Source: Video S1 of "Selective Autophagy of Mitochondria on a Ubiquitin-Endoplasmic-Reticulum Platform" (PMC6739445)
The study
The authors use drugs, gene knockouts and live imaging in cultured cells to ask how the autophagy machinery and the removal of damaged mitochondria (mitophagy) are coordinated. One drug they test is the lactone ivermectin (IVM), used without overexpressing Parkin.

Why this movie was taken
It is part of the basic characterisation of IVM. Live HEK293 cells express mCherry-MITO (a mitochondrial marker) and CFP-LC3 (an autophagy protein that marks autophagosomal membranes). They are filmed before and after adding IVM (15 µM in the matching figure); a yellow "IVM" label marks the treated frames. Top panel: MITO, grey. Middle: LC3, grey. Bottom: merge, apparently with MITO shown green and LC3 red, so display colours do not match the fluorophores. Wide-field imaging. The printed clock runs from 00:00 to 60:00, read here as min:s, so 181 frames are about 20 s apart. No scale bar is visible in the frames supplied.

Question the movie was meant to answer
Do the mitochondria and the LC3 signal change after IVM is added, when, and is there any spatial relationship between them?

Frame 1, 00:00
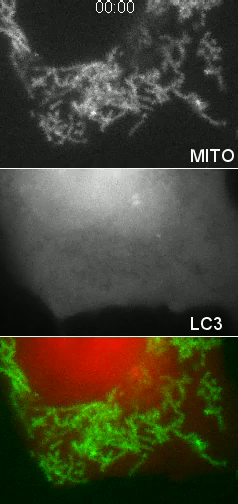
This HEK293 cell holds two systems that mitophagy must bring together: a mitochondrial network, marked by mCherry-MITO, and the autophagy machinery, reported by CFP-LC3. Healthy mitochondria continually fuse and divide, and fusion normally keeps many of them tubular. LC3 is largely soluble until it is conjugated to phosphatidylethanolamine on a forming autophagosome, where it concentrates into puncta. In other work, damaged mitochondria fragment and become ubiquitinated, and receptors then link them to LC3-bearing membranes. The experiment asks whether IVM sets off such a sequence without overexpressed Parkin, and whether LC3 structures form at mitochondria.

No IVM label is present, so this is the untreated baseline. The mitochondria form threads and branched clusters, dense beside a large mitochondria-free region that is probably the nucleus, with some tubules reaching toward the cell edge; fusion therefore appears to be keeping pace with division. LC3 is mostly diffuse, as expected for a soluble pool. It is brightest over the presumed nucleus, which may reflect both nuclear LC3 and the thicker cell there in wide-field. One hazy spot beside that region and a fainter speck could be basal autophagic structures or protein aggregates, but LC3 does not outline the mitochondria. Autophagosome formation is apparently low, although a single frame cannot measure flux.

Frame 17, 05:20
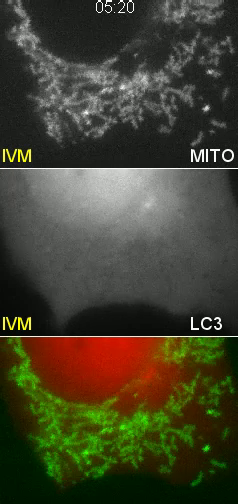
The autophagy machinery has not yet responded, while the mitochondrial network keeps remodelling as it did before treatment. IVM arrives between 03:40 and 04:00, so the cell has had less than two minutes of drug. LC3 remains diffuse, with no new puncta and no enrichment along mitochondria. The hazy juxtanuclear LC3 spot persists throughout, so it predates IVM; it may be a stable perinuclear pool or an aggregate.

Under the nucleus, mitochondria still form a branched mesh that rearranges from minute to minute, probably through motor-driven movement together with fusion and division. Toward the cell edge, the long tubule seen at the start had already given way to a compact bright body and separate short pieces by 01:00, well before the drug. The network as a whole also begins to look slightly less thread-like during the untreated minutes. Neither change can be credited to IVM; basal remodelling or illumination stress could explain them. The periphery now holds several short rods, possibly early added division, but this is not clearly beyond baseline. If IVM impairs respiration, as reported in other cells, structural consequences should follow later.

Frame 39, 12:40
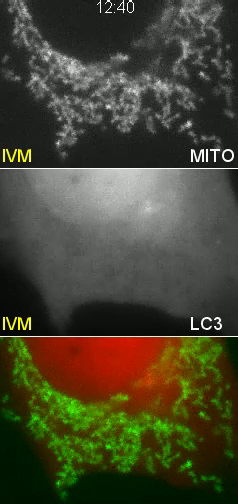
The mitochondrial network is drifting gradually toward shorter units about eight to nine minutes into IVM, while the autophagy machinery has still not engaged. The mesh beneath the nucleus keeps rearranging, and by 12:40 many elements look shorter and more knobbly, with clearer gaps between them, as expected if division begins to outpace fusion. The change has no sharp onset: the thread-like order of the network is only about 7% lower than in the first three minutes, and its decline had begun before the drug. IVM may therefore add to a baseline drift rather than start a new process. In other cells, loss of respiration or membrane potential shifts this balance by activating Drp1 or inactivating OPA1. Neither is measured here. Defocus is unlikely to be the cause, since the image becomes slightly sharper, but overlapping tubules keep the reading tentative.

Mitochondria also move into the cell's lower corner and lateral margin, so transport has not stopped.

LC3 remains diffuse, and its juxtanuclear spot persists with little change. The occasional faint specks are no more than baseline, and LC3 does not gather along mitochondria, although ubiquitination and upstream autophagy factors, unlabelled here, could already be responding.

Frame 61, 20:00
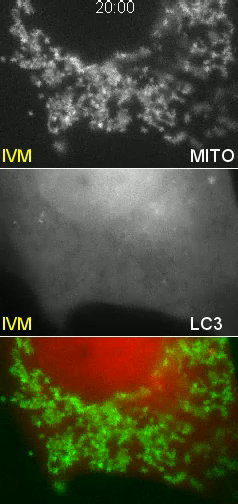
The autophagy machinery makes its first visible response, about 15–16 minutes into IVM. For the first 18 minutes or so the cytoplasm holds essentially no bright LC3 puncta, through many small focus changes. Faint specks appear near the nucleus and low in the cell by 18:40–19:20, and at 19:40–20:00 three or four clear puncta are present. Such spots are expected when LC3 is lipidated and concentrates on forming autophagosomes, and a single focus shift is an unlikely explanation after so long a blank period. The brightest punctum enters from beyond the upper right of the field at 19:40, already compact, so it formed elsewhere in the cell and was carried here, probably along microtubules. The small puncta near the left of the nucleus could have formed locally.

The puncta lie within or beside mitochondria-rich cytoplasm, where chance overlap is likely.

The mitochondria keep drifting toward short, knobbly units. The change is gradual: short rods and connected mesh survive at 18:40, whereas by 20:00 the network is clumpier, with wider gaps, and the group in the lower corner looks separated from it. Division outpacing fusion probably explains this, although clustering contributes.

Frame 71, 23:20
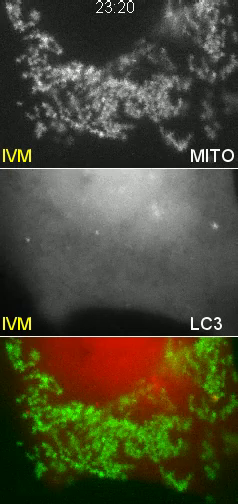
The autophagy machinery is maintaining a few discrete LC3 structures and moving them rapidly about 19 minutes into IVM, but it is not yet making many more. The bright right-hand punctum that entered at 19:40 goes down the right cytoplasm until about 21:00. Bright LC3 is back near the upper edge by 21:40, comes down again, and then stays almost still from about 22:40 to 23:20. Back-and-forth runs of this kind suit an autophagosome switching between microtubule motors, although two different vesicles could have swapped places. Small puncta also recur at the left margin, and another appears to travel inward from the left toward the region below the nucleus. Their persistence rules out a momentary focus artefact. Most LC3 is still diffuse.

The right-hand punctum now touches mitochondrial signal in the merge. It is a candidate contact, but a single wide-field overlap cannot show engulfment.

The mitochondria remain short and knobbly, and the population moves as groups: the cleft through the left side of the mass progressively closes, and mitochondria leave the lower corner. The gap and separated group at 20:00 therefore reflected movement at least as much as division. Short chains persist at the lower border, so fragmentation is neither complete nor clearly advancing.

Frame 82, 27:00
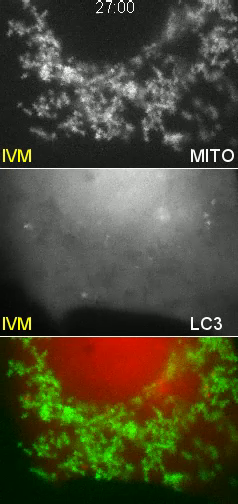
The autophagy machinery is now adding LC3 structures at a few sites, about 23 minutes into IVM. The right-hand punctum lengthens into a touching pair by 24:20, reads as two by 25:20, and by 27:00 a small cluster of about three lies there. Splitting of one vesicle cluster, new phagophores beside old ones, or arrival by transport would all look like this. The left-margin punctum persists and looks broader, and another becomes distinct near the lower cell edge by 26:20. Clear puncta rise from about three to about five, and their persistence supports real autophagic structures over a focus artefact. The inward-moving punctum has faded from view, and most LC3 remains diffuse.

The right-hand puncta now sit mostly beside mitochondria rather than over them, which weakens the earlier overlap as evidence of engulfment. The lower punctum lies among mitochondria, so contact there remains possible.

The mitochondria keep regrouping, and by 27:00 the dense mass below the nucleus has opened into knobbly clusters with wider gaps. Continued fragmentation may contribute, but movement and clumping could produce the same spacing, and some short chains survive.

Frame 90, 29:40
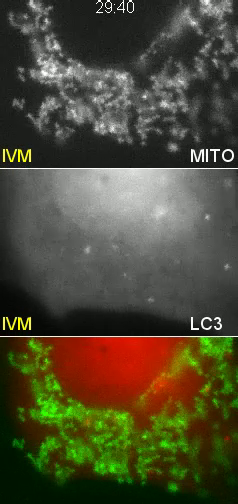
The autophagy machinery now holds one bright LC3 structure at the border between mitochondrial clusters, about 25 minutes into IVM. It appears to have been carried there: the left-margin punctum is last seen at the margin at 27:20, a smeared spot lies midway at 27:40, and a bright punctum sits below the left side of the nucleus from 28:00. It then shifts to and fro within that neighbourhood through 29:40 while the mitochondria rearrange. A tethered or locally growing phagophore could behave this way, as could an autophagosome paused in crowded cytoplasm. LC3 does not surround a mitochondrion, and the mitochondrial signal beneath it is no higher than chance.

The right-hand cluster disperses. With roughly five to seven clear puncta at 29:40, the pool is redistributing more than expanding.

The mitochondria draw back into a denser mass below the nucleus, so the wide gaps at 27:00 were largely movement rather than advancing fragmentation. Their units remain short and knobbly, and a few at the upper left look ring-like by 29:40. These may be stressed, curled mitochondria or just loops of adjacent fragments.

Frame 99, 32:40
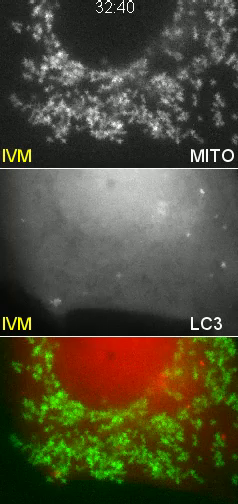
The autophagy machinery sends its main LC3 structure outward to a mitochondrion at the cell corner, about 28 minutes into IVM. The punctum stays below the left side of the nucleus until 31:00, where a smaller neighbour joins it. The larger of the two then crosses the mitochondrial mass in about 80 seconds, nearer the lower-left corner in each frame from 31:20 to 32:20, while the smaller one stays behind. Steps this long and consistently outward suit microtubule transport; in HEK293T cells, autophagosomes do travel toward the periphery as they mature [PMC8732932]. At 32:20 it lies over a small mitochondrial piece in the corner, where mitochondria were already present, and at 32:40 it is larger and irregular beside them. This is a new contact, with no engulfment visible yet.

Several small puncta lie in the right cytoplasm, mostly beside mitochondria. The total, about seven, is modestly higher, and most LC3 remains diffuse.

The mitochondrial mass loosens: from 31:20 a cleft separates a band hugging the nucleus from a lower group, then partly fills with short pieces. Short, knobbly units predominate, consistent with division outpacing fusion, though sharper focus on the right helps resolve them. The ring-like forms do not persist, favouring chance loops of fragments.

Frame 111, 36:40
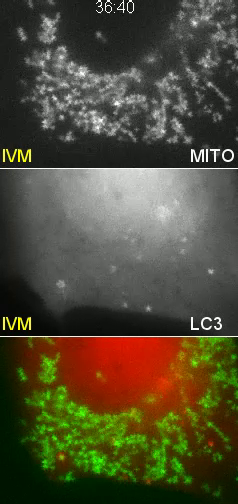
The autophagy machinery wraps a mitochondrial fragment, about 32 minutes into IVM. The LC3 structure near the lower-left corner persists throughout and becomes about 1.6 times as wide as the spot seen below the nucleus earlier. From about 34:00 a small mitochondrial piece sits at its centre, set off from other mitochondria by a dark gap, and by 35:20–36:00 LC3 forms an open curve and then a ring around it. The two stay concentric while the structure wanders and shifts inward to 36:40, as expected if membrane is bound to its cargo; chance overlap would have separated them. This is the movie's clearest mitophagosome. In other work, IVM-damaged fragments are ubiquitinated and engulfed within 30 minutes [PMC8589415], and repeated phagophore nucleation on one target has been proposed [PMC8143212]. Wide-field imaging cannot tell whether the membrane is sealed above and below, and lysosomal delivery is not reported.

More LC3 puncta appear in the central cytoplasm and along the lower edge, giving about eight at 36:40. This modest rise probably reflects new autophagosomes as well as redistribution, though most LC3 remains diffuse.

The mitochondria stay short and knobbly. Clefts open and fill as groups move, and beaded chains persist, notably on the right, so fragmentation remains incomplete.

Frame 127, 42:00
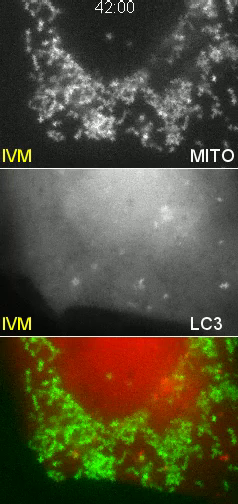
The autophagy machinery keeps its captured mitochondrial fragment enclosed and carries it inward. The lower-left LC3 ring, hollow with a mitochondrial piece at its centre, persists to 39:20, then jumps inward by 39:40 to lie between mitochondrial clusters. Through 42:00 it looks rounder and hazier, but mitochondrial signal remains centred in it. Cargo that travels with its LC3 coat is strong evidence of engulfment, although closure and lysosomal fusion are not shown.

The rest of the pool expands briefly: clear puncta rise from about eight at 36:40 to about fifteen at 40:40, then return to about nine. New formation and turnover may both contribute, or a focus change may bring more into view. By 42:00 an irregular LC3 structure overlaps a small mitochondrial piece in the newly opened central cleft, but engulfment is not resolved. A close pair at the right stays beside mitochondria.

The mitochondria reorganise: from 39:20 the lower part of the mass condenses into a compact clump that persists as gaps open around it, perhaps by motor-driven gathering or adhesion. The isolated mitochondrion over the nucleus has two lobes for several minutes; the smaller pulls away by 41:00 and is well clear by 42:00. This is probably a division, unless two touching mitochondria simply parted.

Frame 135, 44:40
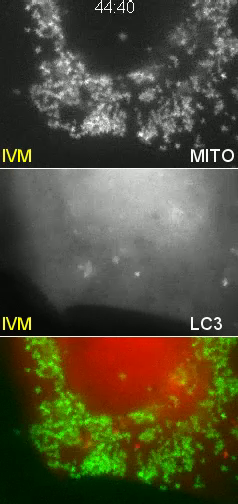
The autophagy machinery still holds its wrapped mitochondrial fragment about 40 minutes into IVM, and other LC3 gathers beside it. The former ring stays between the clusters until 43:20, with mitochondrial signal still mostly centred in it, then shifts to the border of a gap that opened in the mass from about 43:20. A smaller LC3 punctum moves alongside from 42:40 and touches it around 44:00, so by 44:40 the structure is broad and irregular. Docking of a second vesicle explains this better than one phagophore expanding, though membranes could also be added this way. The fragment becomes harder to separate from its neighbours by 44:40.

The central contact is weaker evidence than it seemed at 42:00. Its LC3 resolves into a short chain of puncta that disperses within a minute or two, while the isolated mitochondrial piece is lost among its neighbours. By 44:40 a compact punctum sits in the central cleft without clear mitochondrial signal. Puncta number fluctuates and falls slightly.

The mitochondria stay short and knobbly. The lower clump persists and broadens, and small islands separate below the nucleus by 44:40, probably through continued group movement, although a slight focus change may sharpen the split.

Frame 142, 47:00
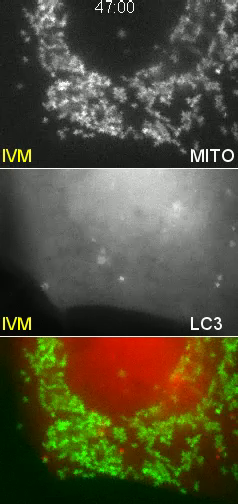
The autophagy machinery keeps its main LC3 assembly in place and shows a second likely mitophagosome about 43 minutes into IVM. At the lower-left cell margin an LC3 punctum appears by 46:40 directly on a small mitochondrial piece, and at 47:00 the two still coincide. Other mitochondria are sparse at this thin edge, so crowding does not explain the match as easily as it would in the mass.

The main assembly brightens and rounds up by 45:20, overlapping mitochondrial signal at a cleft border, then resolves into a loose group of puncta at 46:00–46:20. By 47:00 a compact spot with a smaller neighbour lies slightly nearer the nucleus, and mitochondrial signal still tends to be centred in it. This favours a wrapped fragment with smaller vesicles around it, although the crowded mass no longer lets the cargo be outlined.

A compact punctum persists in the central cleft without clear mitochondrial signal, so not every LC3 structure is at a mitochondrion. The total shows no sustained rise.

The mitochondria regroup within about a minute: the cleft above the lower clump fills by 46:20, and the clump merges into the wider mass. That clump was therefore a reversible gathering rather than a lasting aggregate. Short chains persist on the right.

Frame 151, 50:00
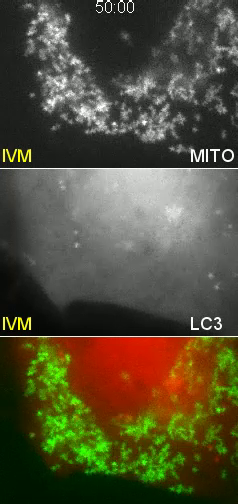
The autophagy machinery moves both of its mitochondrion-bearing LC3 structures about 46 minutes into IVM. At the left margin, LC3 and the small mitochondrial piece found together at 46:40 travel side by side or overlapping from the lower corner up along the cell edge, reaching the level of the nucleus and staying together at 50:00 as the LC3 dims. Shared movement through nearly mitochondria-free cytoplasm makes physical attachment, and probably engulfment, much likelier than chance.

The main assembly travels to the lower border of the nucleus by 47:40–48:00, where it again looks partly hollow and carries a small mitochondrial piece in otherwise sparse cytoplasm. Dynein transport would explain this inward move. From 49:00 its LC3 becomes weaker and more diffuse, and it is a faint haze at 50:00. Dispersal, movement out of focus or lysosomal fusion could each do this.

The right-hand pair stays largely free of mitochondria, and the central-cleft punctum disappears. New puncta at the left keep the total near nine: turnover or redistribution rather than clear expansion.

The mitochondria remain short and knobbly. Groups draw closer to the nucleus on the left, while short pieces partly fill the central cleft.

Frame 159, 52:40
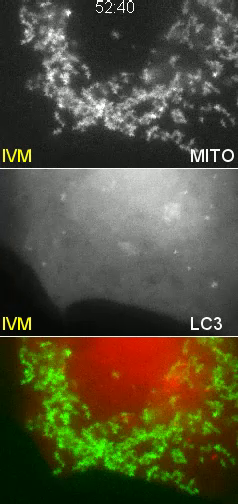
The autophagy machinery keeps its LC3 group at the lower border of the nucleus, so its fading at 50:00 was temporary, probably focus or movement in depth rather than dispersal or loss to acidification. About 48 minutes into IVM, the group is distinct again by 50:40, and small mitochondrial pieces lie close around it. At 52:20 a curved piece partly overlaps LC3, but by 52:40 the two again look mostly side by side. Whether this is still the wrapped fragment that arrived at 48:00 cannot be told.

At the left margin, the mitochondrial piece and its LC3 stay together until about 51:20, nearly five minutes after they first coincided. The LC3 then fades to a haze while the mitochondrial piece remains visible near the edge. LC3 may be leaving a completed autophagosome, or the structure may be tilting out of focus; loss of the cargo is not seen. Right-hand puncta persist in mitochondria-poor cytoplasm, and the total shows no sustained rise.

The mitochondria close the cleft below the nucleus by about 51:00 and form a nearly continuous band, probably by motor-driven gathering. Beaded chains and small loops stand out, including a chain toward the lower right edge at 51:20–51:40. Fragmentation therefore remains incomplete, though touching fragments could mimic connected tubules.

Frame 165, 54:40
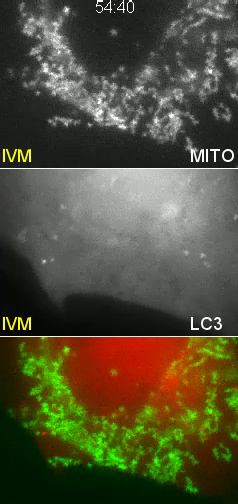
The autophagy machinery loses its LC3 group at the lower border of the nucleus about 50 minutes into IVM. The group weakens after 53:00; it partly overlaps a small mitochondrial piece around 53:40–54:00 and is only haze by 54:40. If this group still contained the fragment wrapped earlier, the fading could mark LC3 release or lysosomal fusion, but dispersal and movement in depth are just as possible, and its earlier fading at 50:00 was reversible. Elsewhere LC3 persists away from mitochondria: a left-margin punctum with a close neighbour lies just outside the mitochondrial mass, and the bright right-hand punctum at 54:20 is replaced by a close pair nearer the nucleus at 54:40, possibly by transport. The total still shows no sustained rise.

The mitochondria keep regrouping. From about 53:40 a short beaded chain stands apart along the lower-left cell edge as the main mass pulls inward, and a compact clump forms at the lower right. Thread-like forms beside the right of the nucleus, and a small loop near the right margin, suggest that fragmentation remains incomplete, although aligned fragments could look the same.

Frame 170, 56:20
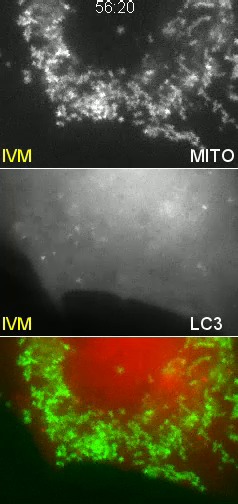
The autophagy machinery keeps a scattered set of LC3 structures about 52 minutes into IVM, with no new capture and no sustained rise in number. The left-margin punctum stays almost fixed throughout, while the mitochondrial mass shifts until its edge lies beside it by 56:20. Here proximity comes from mitochondrial movement, not LC3 recruitment. Small LC3 puncta along the left nuclear border intermittently touch the inner edge of the mitochondrial band, and another at the lower cell edge overlaps the mass at 56:20. Crowding could explain both. A right-hand punctum, bright from 55:40, sits mostly in mitochondria-poor cytoplasm.

The mitochondria regroup quickly: the separate lower-left chain joins the main mass by about 55:20, and the lower-right clump loosens as a beaded chain lengthens along the cell edge. The lower cell margin is also drawing in toward the nucleus, which probably helps to pack the mitochondria. The small loop near the right margin opens into a chain by 55:40, so it was probably a curled tubule or string of attached units rather than a stable ring. Fragmentation thus remains incomplete, and transport still works.

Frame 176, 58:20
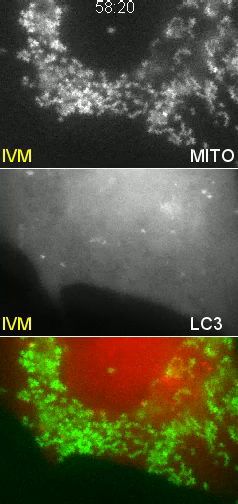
The autophagy machinery again gathers LC3 at the lower border of the nucleus about 54 minutes into IVM. Several puncta appear there from 57:40 and form a short row by 58:20, along the inner edge of the mitochondrial band. This return to a site that emptied by 54:40 suggests a favoured perinuclear region, probably where microtubule transport delivers autophagosomes, rather than lasting attachment to one mitochondrion. At the upper left, an LC3 spot recurs over mitochondria from 57:40 to 58:20, a new candidate contact, but crowding prevents judging enclosure. The left-margin punctum barely moves while mitochondria spread around it, and the right-hand pair remains mostly beside them. The total still shows no sustained rise.

The mitochondria close the cleft beside the lower left of the nucleus by 58:20. At the lower right, the beaded chain extends along the cell edge through 58:00, then is replaced within 20 seconds by a shorter, branched clump. Rapid retraction or folding is likelier than sudden fragmentation, although movement in depth could contribute.

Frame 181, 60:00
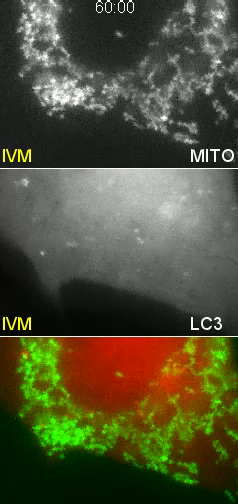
The autophagy machinery ends the hour with scattered, mobile LC3 structures, about 56 minutes into IVM. The upper-left LC3 spot is faint at 58:40, then brightens and recurs from 59:00 to 60:00, overlapping the outer edge of a mitochondrial cluster. Tethering or local phagophore growth could explain this, as could vesicles gathering in a crowded place. The row at the lower nuclear border weakens, while a small group lies farther right along that border at 60:00. The left-margin punctum stays nearly fixed as mitochondria condense beside it.

The mitochondria gather into a compact clump at the lower left from 59:00, while the right side opens into beaded chains and loops, so fragmentation remains incomplete. The lower cell margin keeps retracting: the strip of cytoplasm below the nucleus has narrowed by roughly a quarter since 50:00, so crowding is partly a matter of lost space.

Overall, gradual mitochondrial shortening began before LC3 puncta appeared at about 19–20 minutes on the clock, and most puncta were no closer to mitochondria than chance. Two were different: one wrapped a fragment and moved with it from about 34:00, and one travelled with a fragment along the left margin. Lysosomal delivery remains unshown.

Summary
Mitochondria balance division against fusion, while LC3 stays largely soluble until it is lipidated on forming autophagosomes. Before IVM, which arrived between 03:40 and 04:00, this cell held branched, thread-like mitochondria and diffuse LC3. The mitochondria became shorter and more knobbly gradually over the first 15 to 18 minutes, probably because division outpaced fusion, but the drift had already begun in the untreated minutes. Beaded chains survived to 60:00, and groups kept moving, so fragmentation was incomplete and transport continued.

LC3 puncta were essentially absent until about 19:00, then rose from three or four at 20:00 to about eight by 36:40, peaked briefly near fifteen at 40:40 and settled at seven to ten. Much LC3 stayed diffuse. One structure was carried toward the lower-left corner at 31:20–32:20, met a small mitochondrial piece there, widened and became a ring around it by 36:00. Ring and cargo then moved together, stayed identifiable past 43:00, and probably reached the lower border of the nucleus by 48:00. A second LC3 structure travelled with a mitochondrial piece along the left margin from 46:40 to about 51:20.

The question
The movie answers largely. Both systems differ after IVM: compare 00:00 with 42:00 and 60:00. Mitochondrial change is gradual with no sharp onset; LC3 puncta appear at 19:00–20:00, about 15–16 minutes into treatment. Visible shortening therefore precedes visible autophagosome formation. That agrees with other work, in which IVM fragments mitochondria, lowers respiration and leads to engulfment within 30 minutes [PMC8589415].

The spatial relationship is selective. Most puncta are no closer to mitochondria than chance, and the right-hand pair stays largely free of them. Two structures carry a mitochondrial fragment; the ring at 36:00–39:20 is the best evidence of engulfment. Membrane closure and lysosomal delivery are not shown. One cell with a four-minute baseline that was already drifting, and no vehicle control, cannot establish that IVM caused the changes.

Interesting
1. The LC3 ring keeps its cargo while travelling out to the cell corner region and back toward the nucleus, and its outline roughens as smaller LC3 puncta join it (44:00–46:20). Wrapping and co-movement are fairly certain; whether the puncta add membrane is a guess. Film with ATG13 or DFCP1, and LAMP1, in thin optical sections, to see whether late puncta are new phagophores and when lysosomes arrive.

2. LC3 fades from the left-margin structure after 51:20 while its mitochondrial piece remains visible. LC3 could be released from a sealed autophagosome, quenched after fusion, or lost from focus. The fading is clear; its cause is unknown. Test with a pH-sensitive mitochondrial reporter, an ATG4 block and bafilomycin.

3. The lower cell margin stays near its starting position until about 50:00, then draws in, narrowing the cytoplasm below the nucleus by roughly a quarter in ten minutes as mitochondria pack together. Contractility or weakened adhesion could explain this. Late retraction is fairly certain; its link to IVM is not. Film vehicle-treated cells with actin and paxillin markers, then inhibit ROCK.

